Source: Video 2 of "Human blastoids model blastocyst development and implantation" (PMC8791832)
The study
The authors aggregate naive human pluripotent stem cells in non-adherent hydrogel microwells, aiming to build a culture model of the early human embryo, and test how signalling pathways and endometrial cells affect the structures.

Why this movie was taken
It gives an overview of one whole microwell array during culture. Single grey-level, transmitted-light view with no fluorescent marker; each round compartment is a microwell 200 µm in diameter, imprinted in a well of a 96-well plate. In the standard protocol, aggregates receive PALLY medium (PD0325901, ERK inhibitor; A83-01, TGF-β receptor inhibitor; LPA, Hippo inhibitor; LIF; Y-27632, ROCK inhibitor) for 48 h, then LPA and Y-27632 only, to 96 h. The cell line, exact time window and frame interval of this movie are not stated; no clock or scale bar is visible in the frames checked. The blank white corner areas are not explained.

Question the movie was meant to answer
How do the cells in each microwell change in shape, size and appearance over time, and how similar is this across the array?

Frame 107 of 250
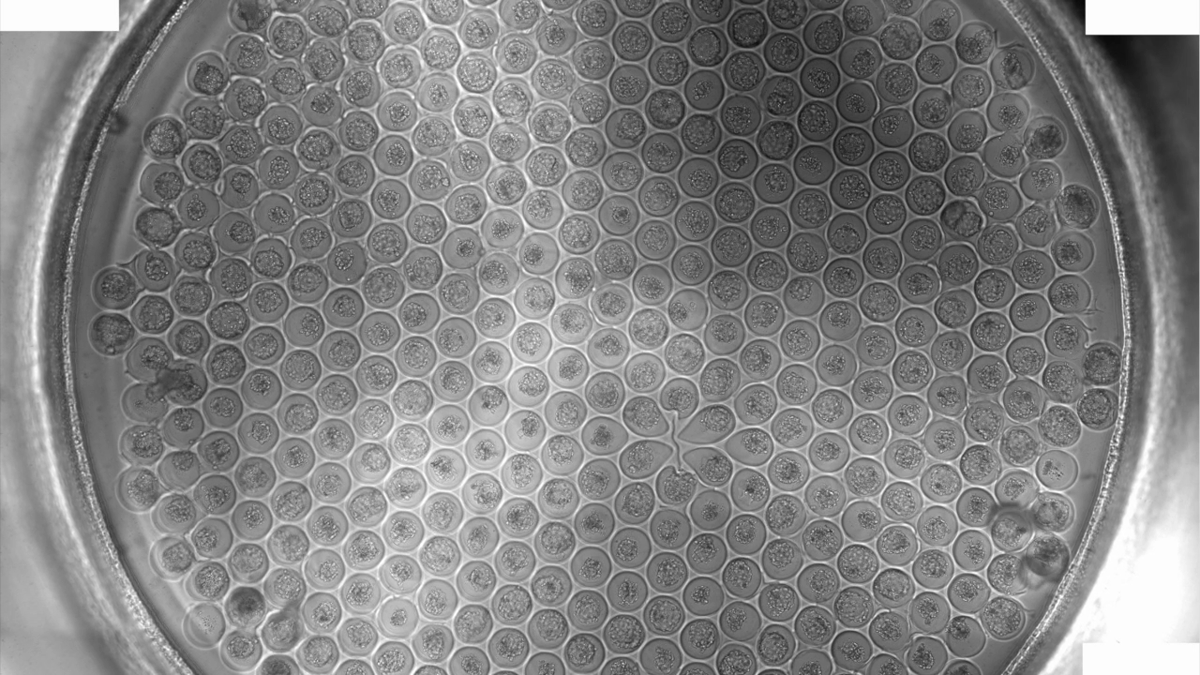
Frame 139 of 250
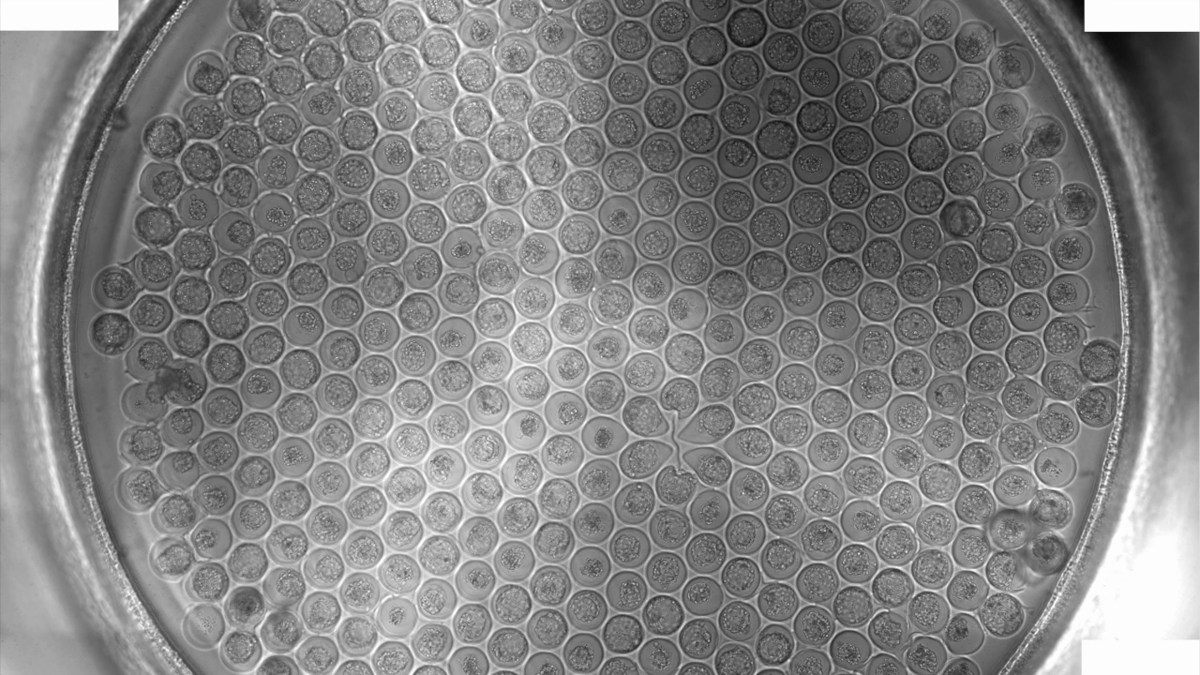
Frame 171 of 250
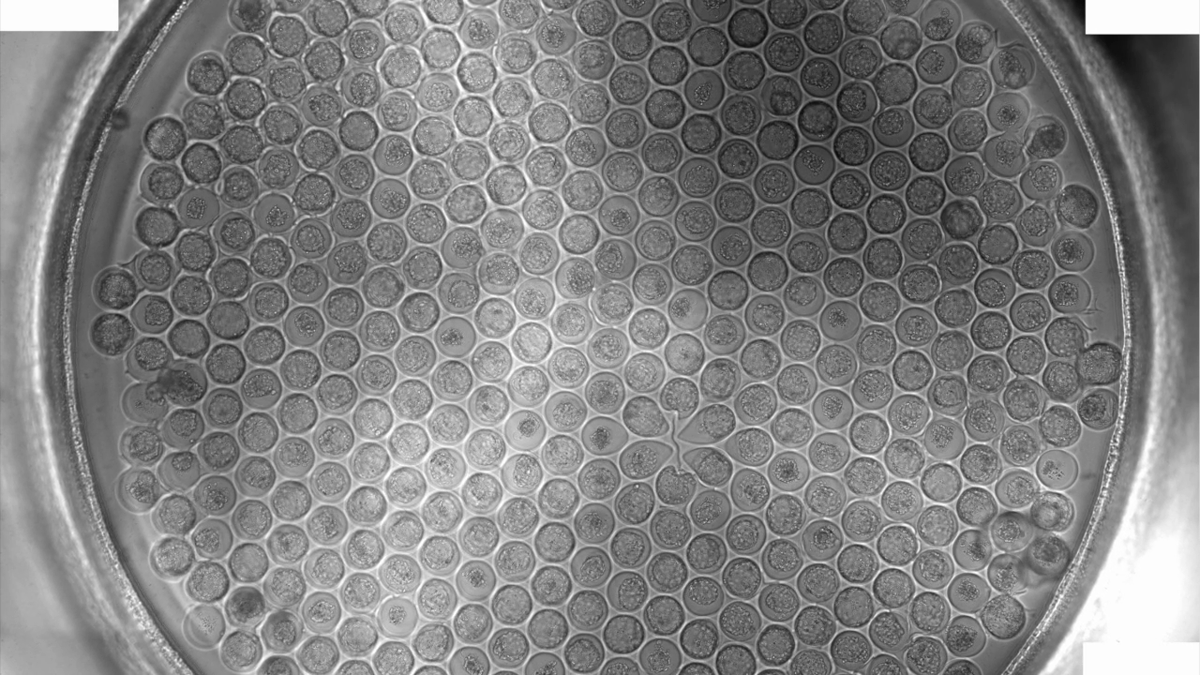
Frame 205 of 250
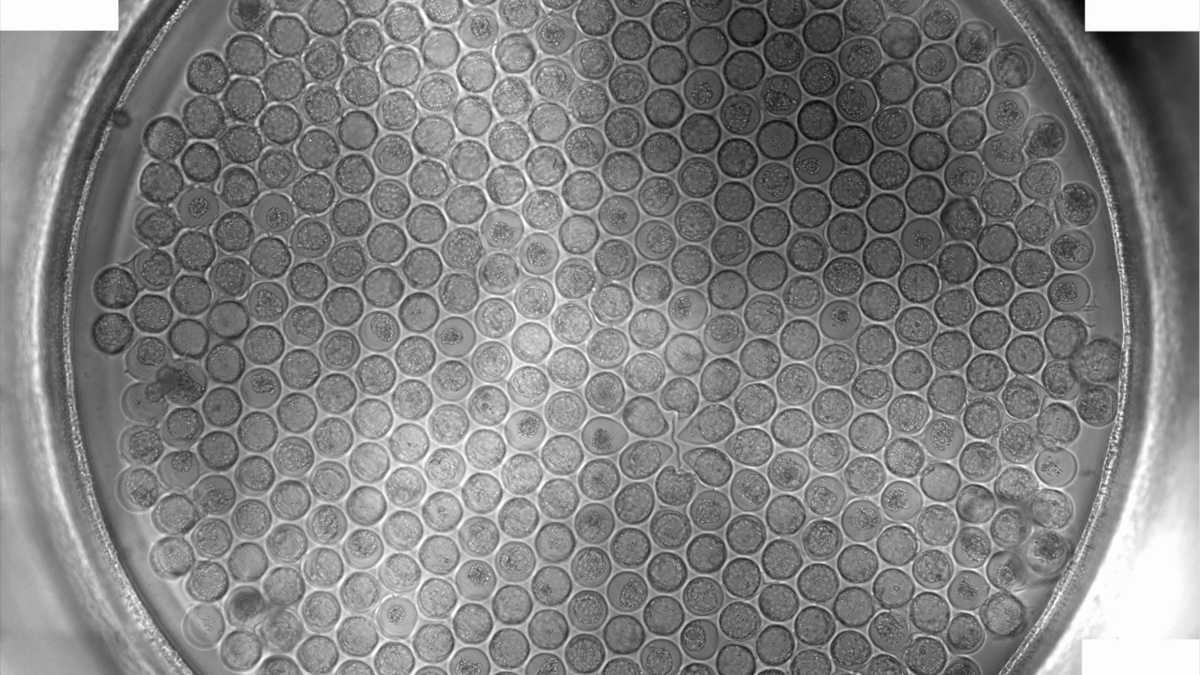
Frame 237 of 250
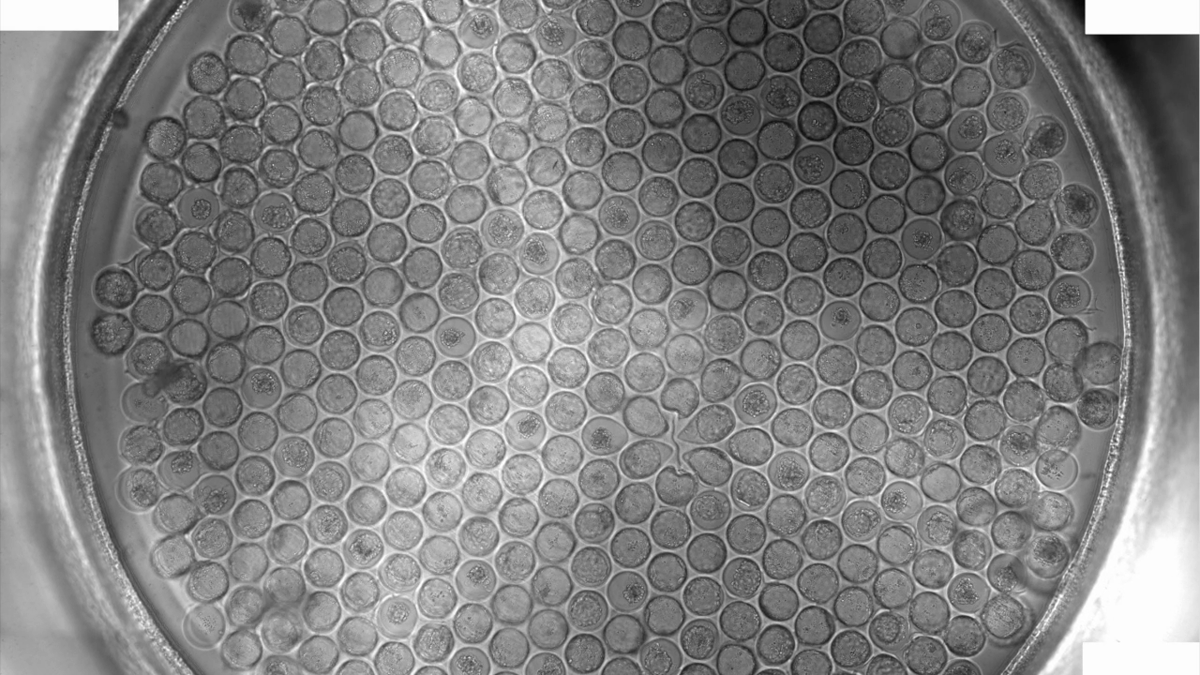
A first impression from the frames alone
Expanded vesicles collapse abruptly and refill slowly, so volume follows a sawtooth rather than a growth curve. Frames: broad discs become compact grainy clusters within one or two recorded steps. The notes' measurements give at least 44 of 320 scorable microwells with an abrupt loss of 25 µm or more, and 36 of 40 large contractions before frame 206 regained their width, typically over 20-35 frames. Established knowledge: human blastocysts also collapse and usually re-expand, for unsettled reasons. Inference: a sealed epithelium pumps, leaks and reseals. The background does not mention this, and the array yields many events in parallel, so it could serve to study why blastocysts collapse.

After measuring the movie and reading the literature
Embryo models deflate suddenly and refill slowly
In at least 18 of 329 tracked microwells a fluid-filled human embryo model clearly shrank within a few recorded images, most then swelling back more slowly; the source paper itself reports these inflation and deflation cycles and cites this movie for them.

Volume, fluid exchange and junction opening cannot be measured in this label-free movie, so the proposed mechanism is untested. The repeated up-and-down implied by 'sawtooth' was also not shown by my tracking: none of 34 wells had a second large, sudden fall before about frame 205, although one of 20 randomly chosen wells (86) did by eye.

Human blastoids are hollow balls of cells that fill with fluid. The first reader noticed that many shrink suddenly and refill. At its core this is real. The file repeats its pictures, leaving about 95 distinct ones, with drift under one pixel. Tracking 329 wells gave 34 sudden, sustained losses above about 19 µm. Looking at every one, I find 18 clear, 8 plausible, 6 without a plain cavity and 2 false. In the clear cases the ball leaves the well wall, becomes a compact cluster, and usually swells again. By tracker 30 of the 34 recovered, in a median of 8 recorded steps. The tracker also missed events, so 18 of 329 is a floor.

Falls are quicker than refills only for large steps: 34 falls against 8 equally sudden rises, and 24 against 3 at a stricter cut. For small steps this disappears, with 80 against 84 and 136 against 201, as expected from noise plus ordinary growth. In Video 1, three of 17 wells shrink abruptly by eye, but automatic falls and rises are alike in size. In Video 3 one blastoid becomes smaller and was not seen to refill; Video 4 shows no collapse in nine frames.

Focus change is unlikely for the clear cases because a gap opens at the wall, but I have no independent measurement excluding it. The falls were not clustered in time beyond chance.

The background given to the reader left out that the authors report this. The text says the structures undergo 'cycles of inflations and deflations', citing this very movie, and Extended Data Fig. 1n shows one and counts 0 to 3 cycles per structure. Their share with at least one cycle, about four fifths, is far above mine; I counted only large, sudden losses before frame 205, and the two are not directly comparable. Figures 1, 3 and Extended Data Fig. 6 add no collapse dynamics.

Rapid loss and slower recovery, with leak and closing gaps as the proposed cause, is described for human blastocysts, and a review calls the mechanism unclear. What remains new is a modest, threshold-dependent timing measurement in one array.

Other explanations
1. Focus, rotation or flattening at constant volume: not excluded by measurement. The texture ratio of 1.01 is no test, since I required contrast to be kept. Against it: visible gap at the wall, and sharp views in Video 1. For it: 2 of 34 calls were texture artefacts. About 5% for the clear cases. 2. Tracker noise: explains small steps, where rises equal or exceed falls, and some called events; not the 18 clear ones. 3. Repeated file frames: real, but measurements use distinct pictures; about 1%. 4. Shared disturbance: at most 3 falls in one step, found in 58% of random shuffles; only strong synchrony is excluded; about 3%. 5. Active contraction of the cell layer as driver: cannot be separated from passive leak; about 25%. 6. Death or permanent failure: may apply to the few that stay small; not to those that refill.

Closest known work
PMC8791832 (source, opened): same phenomenon and movie, cycles counted; does not plot fast fall against slow refill. PMC11247853 (passages read): 3288 human blastocysts; collapse with recovery duration; rapid area loss attributed to fast leak through gaps that close, most re-expanding within 3 h. Same kinetics and proposed mechanism, in embryos. PMC10546075 (passages read): human spontaneous collapse usually followed by re-expansion; mechanism unclear, pump or junction failure proposed. PMC7617227 (searched within): the protocol lists 'cavitated structures collapse or don't expand' as a fault. PMC6993169, PMC6993166: openings only, not opened. Left as new: only the size-dependent asymmetry in blastoids, measured in one array.

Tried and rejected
Two looser texture outlines saturated at the wall and read late smooth vesicles as collapses. The stricter outline worked better before about frame 205 but still gave false and missed events. Time-reversal control (rises): supports asymmetry for large steps, not small ones. Among the 8 rises is a real partial refill (303, f168) following its own fall, and a faint-texture false call (123). Single-step skew was weak (134 falls v. 84 rises beyond 4 px, unfiltered). Synchrony: none found. Texture ratio dropped as evidence because it was part of the selection. Hours per frame unknown.

